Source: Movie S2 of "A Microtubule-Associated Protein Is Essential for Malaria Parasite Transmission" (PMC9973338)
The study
The authors disrupt or tag SPM3 in the human malaria parasite P. falciparum and the rodent parasite P. berghei, and examine the parasites at several life cycle stages. Sporozoites are the stage passed from mosquito to mammal.

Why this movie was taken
It is one of two example movies of P. berghei SPM3-knockout (PbSPM3-KO) sporozoites; another movie shows wild type for comparison. Sporozoites were isolated from mosquito salivary glands, put in RPMI medium with 3% bovine serum albumin, spun onto the bottom of a glass-bottom 96-well plate and filmed with a 25x water objective. Single greyscale panel, apparently transmitted light; no fluorescent marker is described for this movie. One frame every 3 s, 100 frames; the printed clock runs from 00:00:00 to 00:04:57 (about 5 min). Scale bar 10 µm. The caption says an individual sporozoite is shown; nothing in the frames labels it or the other objects in view.

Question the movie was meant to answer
Does a sporozoite lacking SPM3 attach and move on the glass, and if so, what path does it follow?

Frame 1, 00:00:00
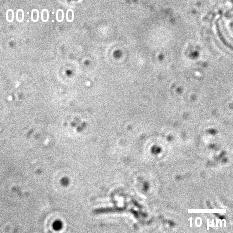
The system is the *Plasmodium* sporozoite, a slender, polarised cell about 10 µm long that must move through skin and enter a hepatocyte after a mosquito bite. In wild type, the apical end secretes TRAP-family adhesins. Actin and myosin A, working between the plasma membrane and the inner membrane complex, pull these adhesins rearward, so the cell glides without changing shape. Subpellicular microtubules beneath that complex help keep the body a stiff crescent. On glass, albumin-activated wild-type salivary gland sporozoites typically circle at about 1–2 µm/s, the path reflecting their curvature. The name SPM3 suggests a link to these microtubules, so the knockout probably tests whether gliding, or the curvature that steers it, survives its loss.

At time zero, spinning has brought material down to the glass, but neither adhesion nor motion can be judged from one frame. The small round bodies throughout the field are probably salivary gland debris. Two elongated profiles are candidate parasites: a nearly straight rod, about 8 µm long, abutting a debris clump, and a smooth arc cut off by the field edge, which could instead border a larger object. No isolated, complete crescent is evident, so the filmed sporozoite cannot yet be identified confidently. Sustained displacement along a body's own axis would distinguish gliding from drift.

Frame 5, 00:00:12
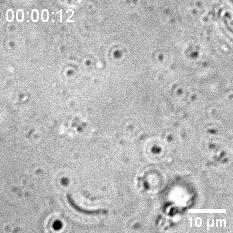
The knockout sporozoite is gliding, so losing SPM3 has not abolished attachment or the motor that drives it. The straight rod beside the debris is this parasite. The two separate because both move: the loose clump slides about 10 µm away in the first 6 s and settles on the glass, while the parasite's front advances the other way, about 8–9 µm in 12 s (roughly 0.7 µm/s), with the rear following along nearly the same track. Particles on the glass stay put while the clump and loose spheres drift the opposite way, which argues against flow carrying the cell. Such progress suggests that actomyosin is still moving adhesins rearward from the leading end, presumably the apical one.

The cell also goes from nearly straight to a crescent, the front bending first and its path turning clockwise in this view. It may be rolling from an edge-on to a side view of a fixed curve, or its body may really be flexing; one projection cannot separate these. The earlier 8 µm length was an underestimate: the exposed arc is about 12 µm. A full circle has not yet been shown.

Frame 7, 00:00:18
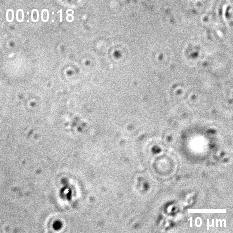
The knockout sporozoite glides further along its own arc, then seems to lift most of its body off the glass. By 15 s both ends have advanced about 4 µm in 3 s (roughly 1.3 µm/s), faster than the earlier average and within the range known for wild type. The crescent is kept and the rear follows the curve, so the body's curvature still appears to steer the path, again clockwise in this view.

At 15 s the front reaches a stationary particle; by 18 s the crescent is replaced by a compact, bright-centred profile just behind it. This is most likely the same cell tilted upright and seen nearly end-on. Which end still holds cannot be read from this frame: the profile lies just behind the former front, but a rear that simply kept gliding would also have arrived about there, beneath a raised front. Full detachment with a tumble is possible too. Uneven adhesion turnover, an obstacle or flow (loose spheres are still drifting) could each cause the lift. Wild-type sporozoites also lose grip at times, so it cannot yet be blamed on losing SPM3.

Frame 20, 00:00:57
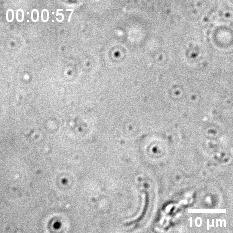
The knockout sporozoite lies down again on a new heading, makes a short fast run, then lifts and swings, without settling into a circle. By 21 s it is a shallow S lying back across the ground it had just covered, one end near where the rear should have been. The raised body therefore probably swung over about a held rear. It bows into a crescent at 24 s, and by 27 s both ends have advanced 6–7 µm along the arc (about 2 µm/s), clockwise in this view and partly against the drift of loose spheres, so the motor must be working.

From 30 s the front end blurs and brightens; at 36–39 s the cell is a two-armed, then compact V-shaped profile, and at 42 s it points back the other way. The body has probably tilted up and swung round. It then slips mostly beyond the field edge at 48 s, so part of its path is unseen, and returns at 51 s as a rod reaching about 8 µm back into view, with its lower end close to where the visible tip had been. At 54 s it is again a shallow S, and at 57 s a crescent about 12 µm long. Rolling of a stiff curved body explains much of this, but a flat crescent would not project as an S, so twist or flexing is likely too. Net displacement is about 20 µm in 39 s; whether losing SPM3 causes the crooked path needs the wild-type comparison.

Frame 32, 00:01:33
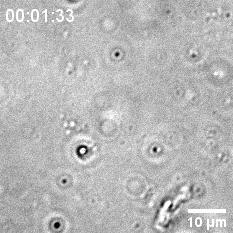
The knockout sporozoite makes a sustained glide, then raises its front and swings it about its rear. From 57 s to 1:09 it travels about 13 µm along its track (about 1.1 µm/s, peaking near 1.5 µm/s), the same end leading. Its heading turns through about 85°, counterclockwise in this view and opposite to its earlier arcs. A small particle passes from its front to its flank to its tail, shifts slightly rearward, then stays put on the glass as the parasite leaves, which favours motor-driven gliding over the drift suspected earlier. The particle may have been pushed aside or carried back by rearward-moving adhesins.

The crescent does not close a circle. It straightens by 1:15 and bows the opposite way by 1:21, and the path bends back clockwise by about 45° into a loose S, consistent with a body rolling as it advances and so changing the face it presents to the glass. At 1:27 the leading end brightens, and at 1:30 it is a ringed disc with a thin tail behind it: the front has lifted while the rear stays low. By 1:33 the ring has moved about 8 µm to the other side of that tail, whose tip has moved little. The rear has therefore probably kept hold while the raised front swung round it. Propulsion survives without SPM3; keeping the whole flat side down looks unreliable in this cell.

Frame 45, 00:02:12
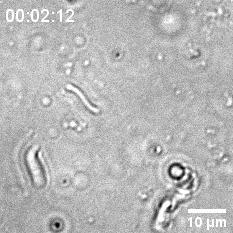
The knockout sporozoite swings its raised body round a nearly held end, comes down as a crescent and pauses. From 1:33 to 1:42 the lower, sharper end stays within about 3 µm while the rest goes from end-on through a short fringed body to a rod pointing the opposite way, so the rear is probably still the pivot. By 1:45 the cell is a sharp arc. Until 1:54 it shifts 4–5 µm with little rotation, its front moving sideways rather than along its curve, so drift may contribute as much as the motor.

From 1:54 to 2:06 it moves only about 1–2 µm overall. Meanwhile a second, defocused elongated body, probably another sporozoite floating above the glass, travels about 1 µm/s in the drift direction, so the first cell is probably anchored. It can hold, but gliding is not sustained.

Within this pause, at 1:57, the crescent becomes a shallow S for one frame and is a crescent again by 2:00; at 2:12 the S returns. Rolling of a planar crescent alone would not give this shape, so the body is probably flexing or twisted out of plane, and the change reverses within seconds. Whether that reflects weaker microtubule support without SPM3 remains a guess.

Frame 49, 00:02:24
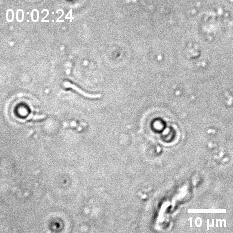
The knockout sporozoite is now held at one end while the rest of its body swings, so it is attached but not gliding. Its bulbous end stays within about 1 µm, whereas the free end sweeps roughly 4 µm, step by step, and the S relaxes into a shallow bow. A terminal adhesion is probably acting as a hinge. Because the swing follows the drift of loose material, flow may be doing the pushing. Active waving is also possible, since wild-type sporozoites attached by one end are known to wave. Which end is held cannot be told here.

The second elongated body, probably a floating sporozoite, travels about 14 µm in 12 s alongside the drifting sphere pair. It appears hooked, then nearly end-on as a ringed disc with a short tail, consistent with passive tumbling. This strengthens the earlier end-on readings, and some "loose spheres" could themselves be tilted parasites. Beside it, the first cell's hold on the glass is clear: without SPM3 it can anchor, but propulsion is intermittent.

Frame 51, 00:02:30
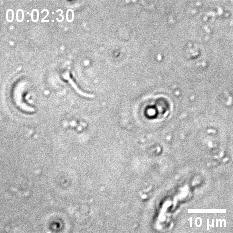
The knockout sporozoite loosens the hold that had made its bulbous end a hinge. That end advances about 2 µm, mostly in the first 3 s, and stops against small particles while the tapered end follows by a similar distance. The cell also turns and bows more deeply. That is partly lengthwise movement, so a slow glide with the bulbous end leading is possible. However, at roughly 0.3 µm/s and broadly along the drift, it could equally be a loosely held cell being dragged. The suspended sphere pair covers about 4–6 µm in the same time, turning as it goes, so some grip on the glass probably remains.

The floating body tips from nearly end-on into a clear crescent, supporting its identification as a sporozoite. It then shifts about 3 µm in 3 s with the drift rather than along its curve, carrying a particle in its concavity, so this is passive transport. If it is also a knockout sporozoite, it shows that pronounced curvature can persist without SPM3 or glass adhesion.

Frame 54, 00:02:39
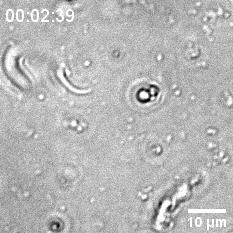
The knockout sporozoite settles into a fuller crescent without clearly gliding. At 2:33 it still ends in a bulb; by 2:36 the bulb has flattened into a smooth, deeper bow, and it is similar at 2:39. Lowering a raised, foreshortened end toward the glass would explain this better than a change in the cell itself, so the bulb was probably the tilted leading end. How far the body lengthens cannot be read, because the end now runs up to small particles on the glass: the visible line is 13–14 µm with them, against 10–11 µm for the cell just before. The tapered end shifts only about 2 µm in 9 s, partly sideways, which suggests slow turning or dragging on a weak hold rather than propulsion along the arc. The suspended sphere pair moves about 5 µm meanwhile, so some adhesion still probably resists the drift.

The floating sporozoite travels about 7 µm with the drift and appears longer and shallower, consistent with tumbling; its broad fringes put it away from the focal plane. The apparent curvature of both cells depends on their orientation, so these frames cannot show whether losing SPM3 alters it.

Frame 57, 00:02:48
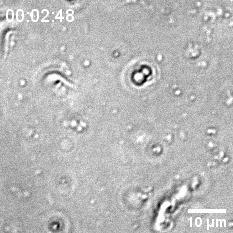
The knockout sporozoite holds position for about 6 s, then jumps forward along its own track. Up to 2:45 its tapered end stays put while the body rolls or flexes into a shallower bow. Over the next 3 s both ends advance roughly 4 µm (about 1.3 µm/s), with the bright end leading and the tapered end lying where the mid-body was. The sphere pair drifts about 2 µm in that step, in a clearly different direction, so this is probably motor-driven gliding, although elastic release of an adhesion could contribute. Wild-type sporozoites are also known to move unevenly as their adhesions form and release.

The leading part now arches the opposite way with broad fringes, so it has probably lifted or rolled off the glass. Two particles stay behind on the glass as it leaves. The floating sporozoite drifts toward the field edge.

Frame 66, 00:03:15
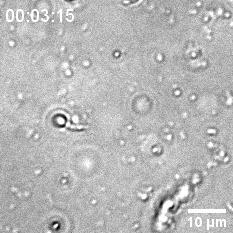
The knockout sporozoite swings its raised front round to a new heading, lands, and makes its clearest glide so far. From 2:48 to 2:57 its rear tip stays within about 1.5 µm. The lifted front points one way at 2:51, has swept through roughly 100° by 2:54, still fringed, and by 2:57 the body lies flat as a sharp crescent about 12 µm long. The cell thus re-aims by pivoting on its rear. From 2:57 to 3:00 both ends advance about 5 µm along the same arc (roughly 1.6 µm/s), largely against the drift of the sphere pair, so the motor and adhesins must be working. The body's curvature steers the path, with a radius near 6 µm, but the cell turns clockwise in this view; wild-type sporozoites, including this study's example, turn counterclockwise, mainly so in other work [PMC12884444].

At about 3:00 the front meets a particle cluster, pushes past it and slows. By 3:12 a ringed disc with a thin tail has replaced the crescent, probably the front tilted up while the rear stays low. The rear still advances at about 0.5–0.9 µm/s, completing nearly half a circle. The cluster's particles are rearranged, so collision may have lifted the front, though adhesion failure could also explain it.

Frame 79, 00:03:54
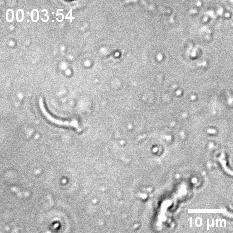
The knockout sporozoite stops gliding and pivots about its former rear end, so the circular run ends at about half a turn. That end creeps roughly 2–3 µm between 3:21 and 3:42, then stays within about 1 µm beside a small particle, probably held by a local adhesion. The raised front tips down by 3:27 into a broadly fringed arc, still largely off the glass. Between 3:36 and 3:42 it swings about 12 µm to the other side (about 2 µm/s), while the anchored end barely moves.

Suspended spheres had drifted broadly that way, so flow could push the raised body, though active waving remains possible. The cell then goes from a bow through near-straight to a sharp crescent bowed oppositely by 3:54, which fits a stiff, curved body rolling flat onto the glass. It is now positioned to glide, but has not visibly restarted. Without SPM3, it retains one-end attachment and curvature; sustained whole-body adhesion appears to be the inconsistent step in this cell.

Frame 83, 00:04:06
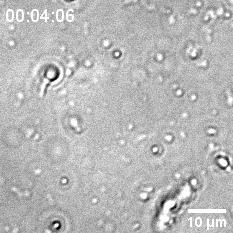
The knockout sporozoite releases its rear and glides again, then loses its front from the glass. From 3:54 to 4:00 the end that had swung free leads and the rear follows the curve at roughly 1–1.6 µm/s, leaving a stationary particle behind. The rear hold was therefore reversible, as adhesion turnover requires, and the same end appears to lead as in the earlier run, consistent with fixed apical polarity.

At 4:00 fringes border the cell, and by 4:03 its front is foreshortened; at 4:06 it is a ringed disc with a thin tail, again front up and rear down. The rear still creeps about 2 µm in the last 3 s, having turned through about a third of a circle. Lifting begins some 3 µm short of the nearest particles, which weakens my collision explanation and favours weak frontal adhesion, though rolling could contribute. A second elongated body, probably a sporozoite, also tips end-on nearly in place.

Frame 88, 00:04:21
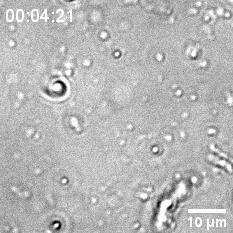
The knockout sporozoite slows to a near-halt at its rear while its raised front sweeps around it, so one-end attachment replaces gliding again. The rear tip creeps about 1 µm by 4:09, then progressively less. Between 4:09 and 4:18 the ringed front swings through roughly 130° about that tip, at up to about 1.8 µm/s, passing over two particles without carrying them off. This fits a front held above the glass and a rear adhesion acting as a pivot.

By 4:21 the front lies back near the rear and the body projects as a tight hook. It may have swung back, or the rear may have slipped and let the stiff crescent roll. Such turning, with little consistent drift visible nearby, makes active attached waving likelier than I allowed earlier, though local flow is not excluded. Known wild-type sporozoites also wave, so this is not yet a knockout defect.

The second elongated body tips from end-on to lengthwise, still defocused.

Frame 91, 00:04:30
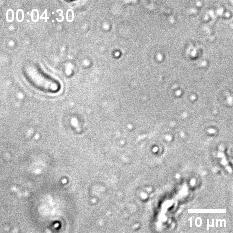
The knockout sporozoite stays attached at one end while the rest of its body tips outward above the glass, so it anchors again without gliding. Its sharply focused end remains within about 1 µm. The projected body lengthens from a compact hook to about 7 µm by 4:24 and about 10 µm by 4:27, then changes little. The far end stays blurred and fringed, so it is probably still raised. The hook was therefore more likely a foreshortened, nearly upright crescent than a tightly bent cell.

The held point lies about 3 µm from the thin tail seen at 4:21, so I can no longer be sure that the pivot is the former rear.

Between 4:24 and 4:27 the body also swings about 30° sideways, whereas a nearby suspended sphere drifts only about 2 µm over 9 s, in a different direction. Active waving or relaxation of the stiff body about a terminal adhesion fits this better than simple flow, but local flow remains possible. Full-length contact, which sustained gliding probably needs, has not been restored.

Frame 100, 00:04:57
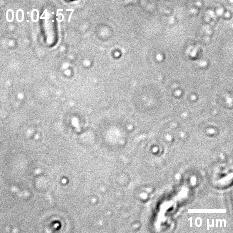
The knockout sporozoite lowers its raised end onto the glass and makes one more fast circular run before losing its front again. By 4:39 the body lies flat as a sharp crescent. Over the next 3 s both ends advance about 6 µm along the arc (roughly 2 µm/s, as fast as its best earlier step at 0:24–0:27), then about 1 µm/s to 4:48. The former raised end leads, so the held point was probably the rear after all. The run is again clockwise in this view.

As fringes broaden, the front lifts: at 4:51 it is a ringed disc ahead of a low tail and at 4:54 a hook, while the rear still creeps, after a turn of about a third of a circle. By 4:57 the body extends outward, blurred, from a nearly held rear, pointing along the drift of suspended spheres, so flow may contribute.

The fastest steps thus come when the whole crescent lies along the glass. In this cell, the motor and reversible adhesion work without SPM3 and the path is an interrupted arc; keeping the front down appears to be the unreliable step. Whether that is a knockout defect needs wild-type cells and population counts.

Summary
A sporozoite glides when actin and myosin A pull surface adhesins rearward, while a stiff, curved body steers it. This SPM3-knockout cell used that system in a repeating, interrupted cycle: it glided along its curve, raised its front, usually swung round a nearly held rear, came down on a new heading and glided again. It moved away from a debris clump by 0:12 and ran at about 1.3 µm/s, then tipped up at 0:18. A second run at 0:24–0:27 reached about 2 µm/s; more tilting followed and it nearly left the field at 0:48. From 0:57 to 1:24 it made its longest glide, turning first one way and then the other. The front rose and swung at 1:27–1:42. Between 1:45 and 2:45 the cell mostly drifted a little, held on or swung about one end, twice taking an S shape. After a short advance at 2:45–2:48 and another swing, it made three flat, curved runs, at 2:57–3:12, 3:54–4:06 and 4:39–4:54, again reaching about 2 µm/s. Each ended with the front raised and the rear slowing. Identity through the end-on views is probable rather than certain.

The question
Yes: this sporozoite attaches and moves on the glass without SPM3. The clearest evidence is at 2:57–3:00, when both ends advance along the same arc largely against the drift, supported by 0:57–1:09, 3:54–4:00 and 4:39–4:48. Its path is a chain of arcs, none more than about half a circle, joined by lifting, pivoting and crooked travel. The study's wild-type example is very different: it completes about 8.6 circles in the same time at about 1.1 µm/s, always counterclockwise, keeping its crescent shape and never lifting. So the knockout's speed is not the problem; persistence and path are. The second knockout example is likewise crooked and changes shape. One wild-type and two knockout cells fit a knockout effect, but population counts are needed to show it.

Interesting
1. The front lifts while the rear stays low or still creeps (1:30, 3:12, 4:06, 4:51), and the raised body then swings round the rear (clearest at 2:48–2:57 and 3:36–3:42). Frontal adhesion may be the less stable contact, or the body may curve out of plane. Other work links the adhesin TREP to adhesion strength at the front and TRAP to the rear [PMC8557484]. The pattern is clear and absent from the wild-type example; its cause is not known, and flow may help push the raised body. Interference reflection or traction microscopy of both genotypes, with an apical marker, would test it.

2. The body takes a shallow S at 0:21, 0:54, 1:57 and 2:12–2:24, at 1:57 for only one frame between crescents. A rolling planar crescent would not project this way, so it may be flexing or twisted, possibly through altered microtubule support. S shapes also occur in the second knockout example but not in the wild-type one. Confidence is moderate that the shape is real, low on its cause. Fast three-dimensional imaging with labelled microtubules, plus bending measurements, would test this.

3. Nearly every run turns clockwise in this view (0:06–0:15, 0:24–0:27, 1:12–1:24 and the three late runs); only 0:57–1:09 turns counterclockwise. The wild-type example turns counterclockwise throughout, as is known for wild type, and sporozoites with fewer microtubules turn clockwise more often, which was read as disturbed dorsoventral polarity [PMC6669926]. Losing SPM3 may likewise let the cell glide on the wrong face. The direction is clear here, assuming the movies share one image orientation; the cause is a guess. Scoring turning direction in many flat-gliding cells of each genotype, without flow, would test it.

